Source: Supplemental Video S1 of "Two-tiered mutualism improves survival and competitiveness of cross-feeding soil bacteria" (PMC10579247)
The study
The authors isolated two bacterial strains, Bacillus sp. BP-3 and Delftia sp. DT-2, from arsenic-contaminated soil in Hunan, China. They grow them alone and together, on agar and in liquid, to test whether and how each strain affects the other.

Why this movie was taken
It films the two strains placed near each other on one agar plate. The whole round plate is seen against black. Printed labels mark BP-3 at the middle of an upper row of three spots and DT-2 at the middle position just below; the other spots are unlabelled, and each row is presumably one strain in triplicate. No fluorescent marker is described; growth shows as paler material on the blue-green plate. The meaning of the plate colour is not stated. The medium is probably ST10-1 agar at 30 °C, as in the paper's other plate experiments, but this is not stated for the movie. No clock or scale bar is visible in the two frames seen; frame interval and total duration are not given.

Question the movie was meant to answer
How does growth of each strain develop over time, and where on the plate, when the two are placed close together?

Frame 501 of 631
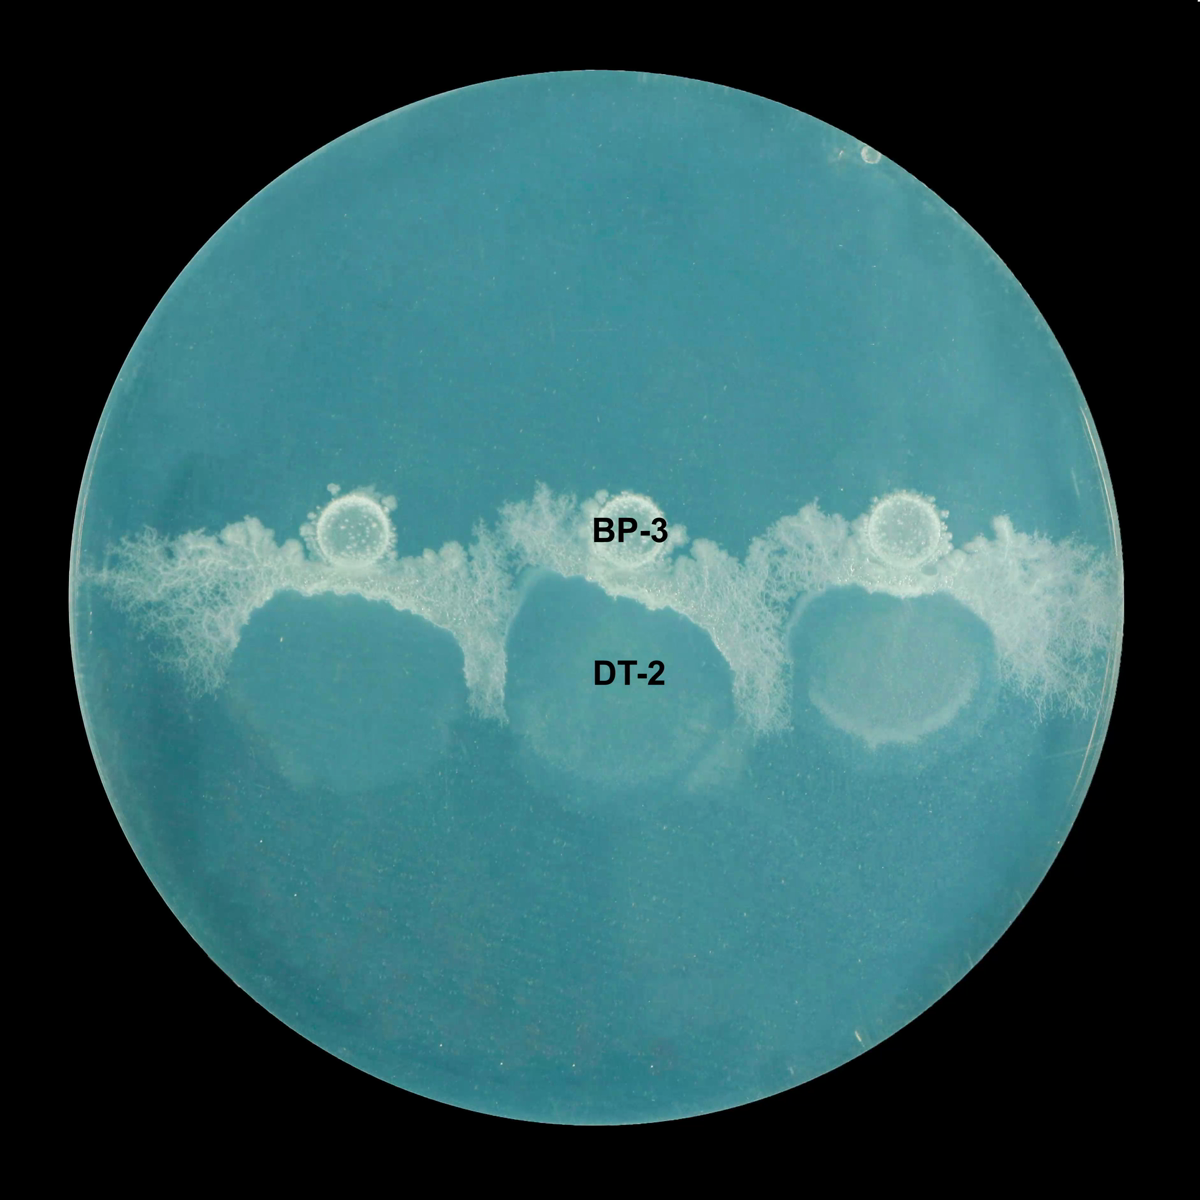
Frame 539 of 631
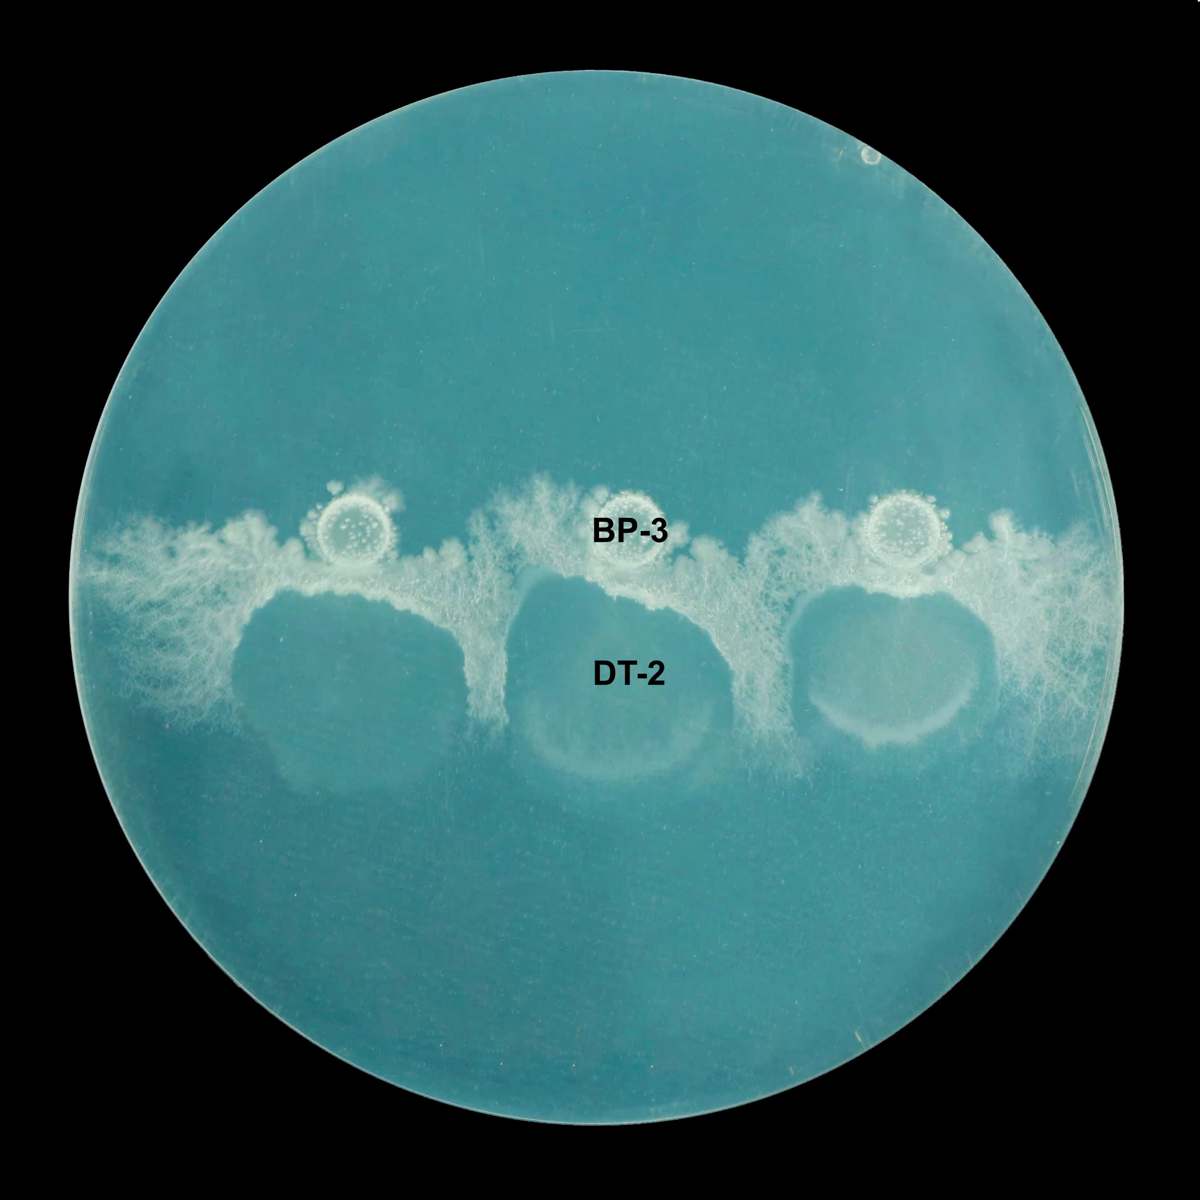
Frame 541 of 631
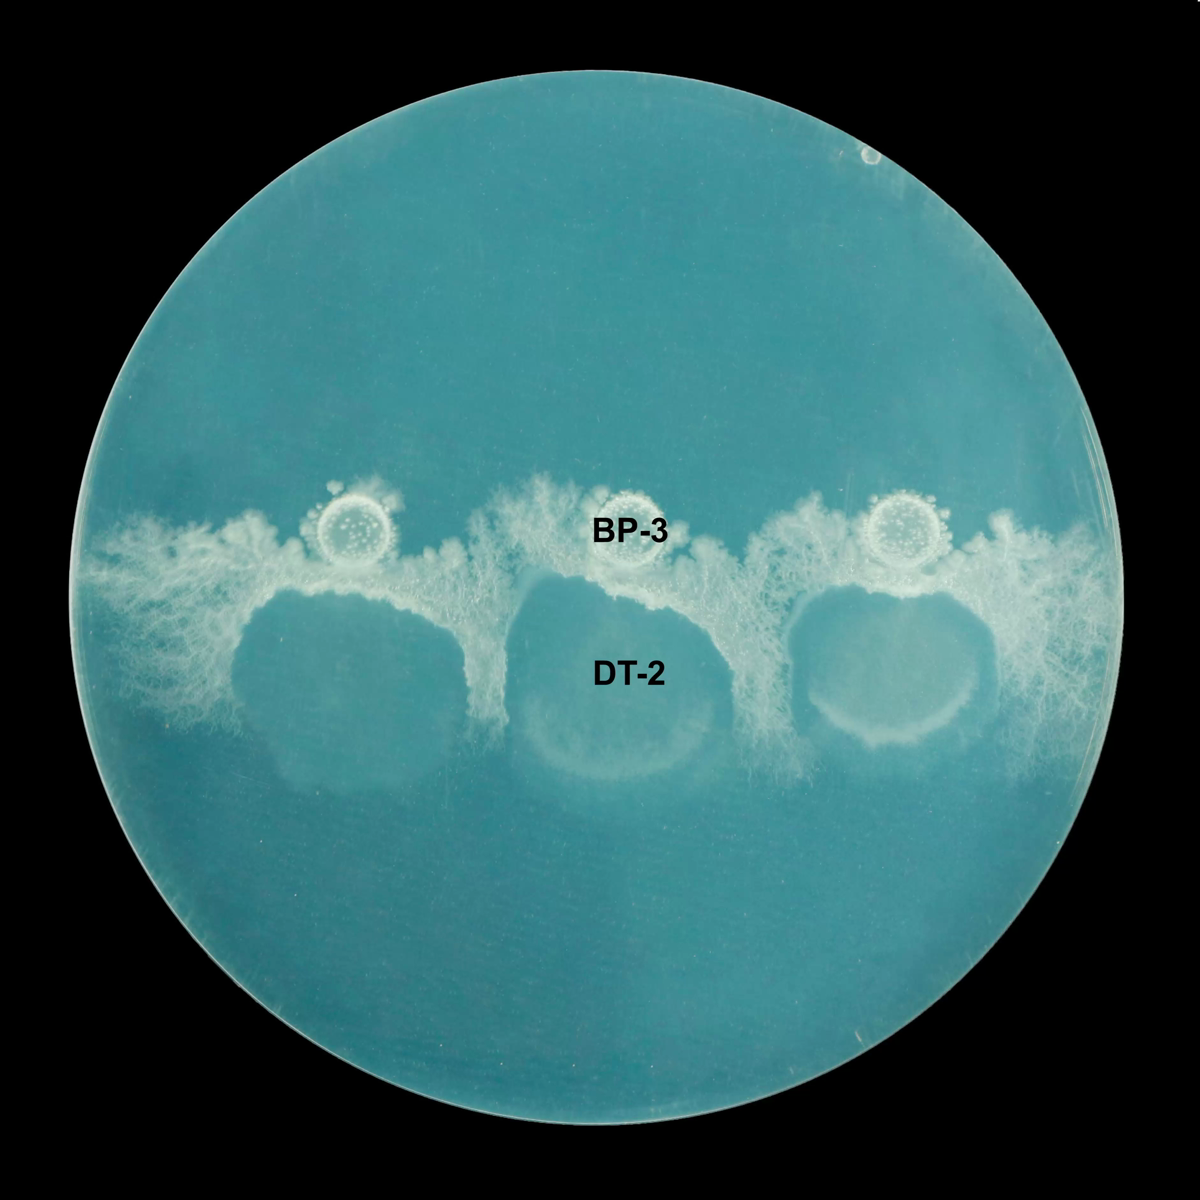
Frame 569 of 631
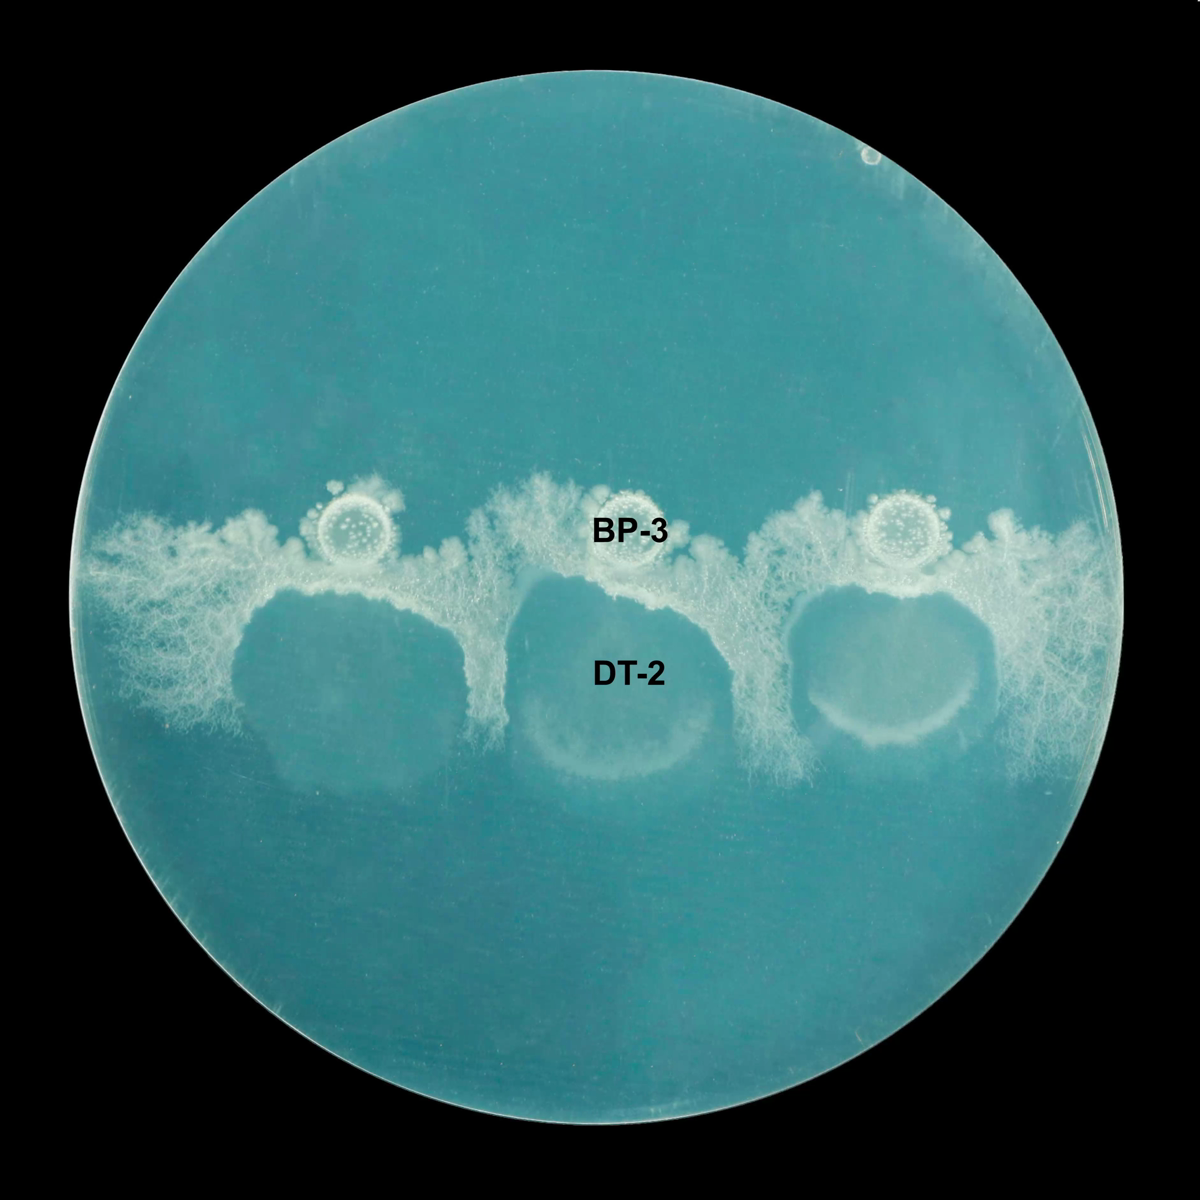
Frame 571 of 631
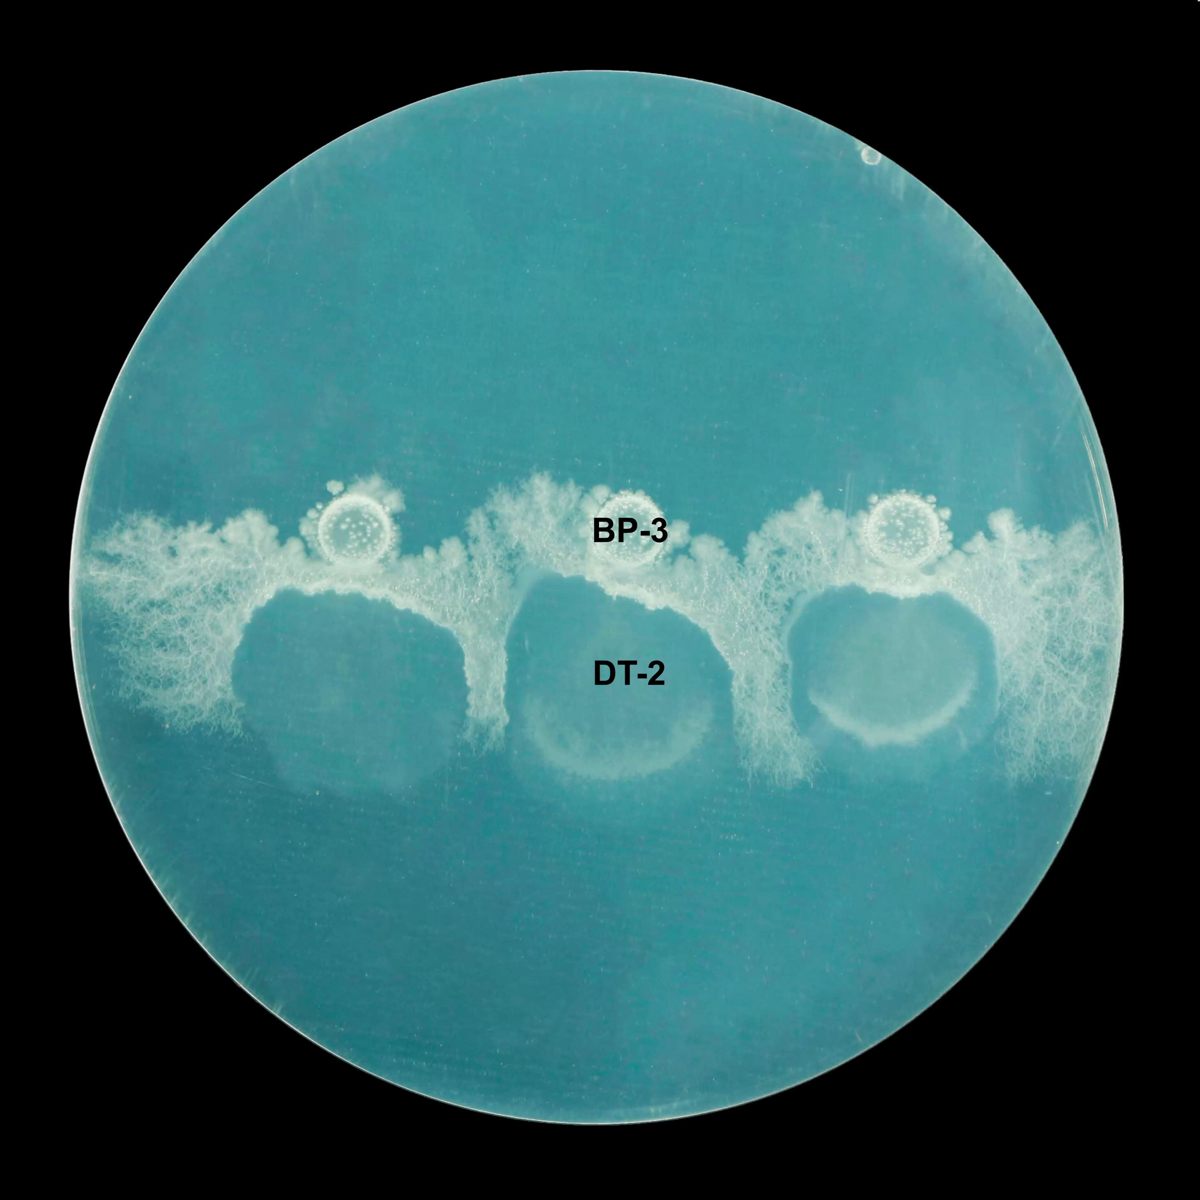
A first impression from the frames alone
DT-2 develops a dark, thin margin beside BP-3 that could be hidden thinning or inhibition, not just crowding. Seen: around frame 415 the right DT-2 film is fairly even up to its border with BP-3. From about frame 487 it is a pale disc set inside a distinctly darker rim that follows the BP-3 front, and the middle film is dark on its BP-3-facing half but pale on its far side. My notes read this as thickening away from BP-3 and repeatedly reported no clearing, but that was judged by eye under changing lighting. Established: Bacillus species often secrete diffusible antimicrobials, and depletion gives similar rims. Inference: the rim may have failed to thicken, or may have lost DT-2 cells. The second reading would make the interaction harmful to DT-2 and would change the overall answer from mutual exclusion to one-sided benefit.

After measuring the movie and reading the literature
Dark Delftia rim: interior brightened, rim did not fade
In one of three Delftia films a dark rim beside Bacillus appears because the film inside it becomes paler while the rim itself does not fade; in the other two films the lighting is too uneven to rule out a small loss, and cell death was never tested.

What could not be tested comes first: there are no viable counts and no movie of DT-2 alone, so death without visible loss stays open. The supplement's agar photographs (Fig. S1) could not be opened.

Delftia DT-2 spreads as a faint film below Bacillus BP-3, which then grows around it. The first reader saw a dark margin in DT-2 beside BP-3 and asked whether it was hidden thinning or inhibition.

A dark rim along the BP-3 front is clear in 1 of 3 films, the right one. At frame 391 rim and interior are equally pale; by 631 the rim is about 5 green levels dimmer, with a larger gap in red. That contrast holds under all five ways I fitted the bare agar. In the middle film the dark half is a broad dim area opposite a bright far crescent. The left film has no dark rim in green.

In the right film the rim did not fade between 391 and 631: it rose in 5 of 5 fits, in green and red, and the interior rose more. So the rim was left behind rather than lost. The other two films do not settle the sign. From 391 their rims rise in 4 of 5 green fits and fall in the fifth. From 451 the middle rim falls in 5 of 5 and the left in 3 of 5. The middle interior dips too, which suggests lighting, but a small loss there is not excluded.

A dim margin also lies on the side facing bare agar in 2 of 3 films, before BP-3 contact in 1 of 3. In the second movie it appears in 1 of 2 DT-2 arms, again before contact at one edge. The other arm shows no ridge and stays dim between the BP-3 lobes, which fits local suppression better than my reading. The paper's single DT-2-alone streak has a pale core and dim borders.

The simplest account is a film whose interior thickens later than its edge, much as E. coli colonies keep a thin margin. The lopsidedness is the open part: DT-2 thickens most away from BP-3, although it can live on BP-3's pyruvate. Depletion, an inhibitor or simply fresh agar could explain it, and one plate cannot separate them.

The passages read do not describe the margin. The paper shows DT-2 gaining from BP-3 in liquid and from supernatant, and nothing measured here overturns that.

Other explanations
1. BP-3 kills or clears DT-2 at the border (about 8%). For: middle rim lower at 631 than at 451 in 5 of 5 green fits; Bacillus can eliminate a neighbour (PMC5515258). Against: right rim does not fade from 391 in 5 of 5 fits; the middle interior dips with its rim; a margin occurs without contact; BP-3 supernatant enlarged DT-2. Death without lysis is untested.

2. BP-3 prevents nearby DT-2 from thickening, by depletion or an inhibitor (about 40% as a contributor, compatible with the best explanation). For: crescents on the far side in 2 of 3 films; upper arm dim between BP-3 lobes and paler at its far end. DT-2 grows on pyruvate (Fig. 3E), so simple feeding from BP-3 would predict the opposite. Against: free-side margins are also dim; the left film hardly thickens anywhere.

3. Lighting or compression (about 5% for the right rim; a likely cause of the small swings in the other two). Right contrast survives five fits and two channels.

4. Physical crowding alone (about 5%): does not predict margins on unconfined sides.

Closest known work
Nearest opened: PMC6411370 (passages): E. coli colonies on hard agar keep a thin margin while the interior grows upward, limited by nutrients. Same logic; differs in species, a much narrower margin, and no neighbour. Left as new here: thickening lopsided away from a partner that the paper shows to be beneficial, in 2 of 3 films on one plate, cause untested.
PMC10579247 (opened): the same plates; mutual promotion; margin not described in passages read.
PMC2882925 (passages): Serratia colony form and rims depend on self-patterning and on neighbours; different organism.
PMC5515258 (passages): B. subtilis engulfs and eliminates B. simplex, with viable counts; here no invasion or clearing is visible.
PMC5180123 (passages): Pseudomonas inhibits B. cereus and shapes its edge; the harmed partner is the reverse.
PMC13293705 (abstract only): directional growth toward a partner; not a rim.

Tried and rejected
In-between frames for timing: codec lag. Raw brightness: agar drifts by 10-20 levels. My earlier claim that all three rims do not fade: narrowed to the right film after five agar fits and a second starting frame. Fit using only agar below or only above: kept as extremes; they bracket the answer because lighting runs top to bottom. Lighting fit on the second movie: failed (residual SD 22-29), so only same-frame local comparisons are used. Distance from each frame's own front: the front moves. Left-film lower peak: edge irregular.

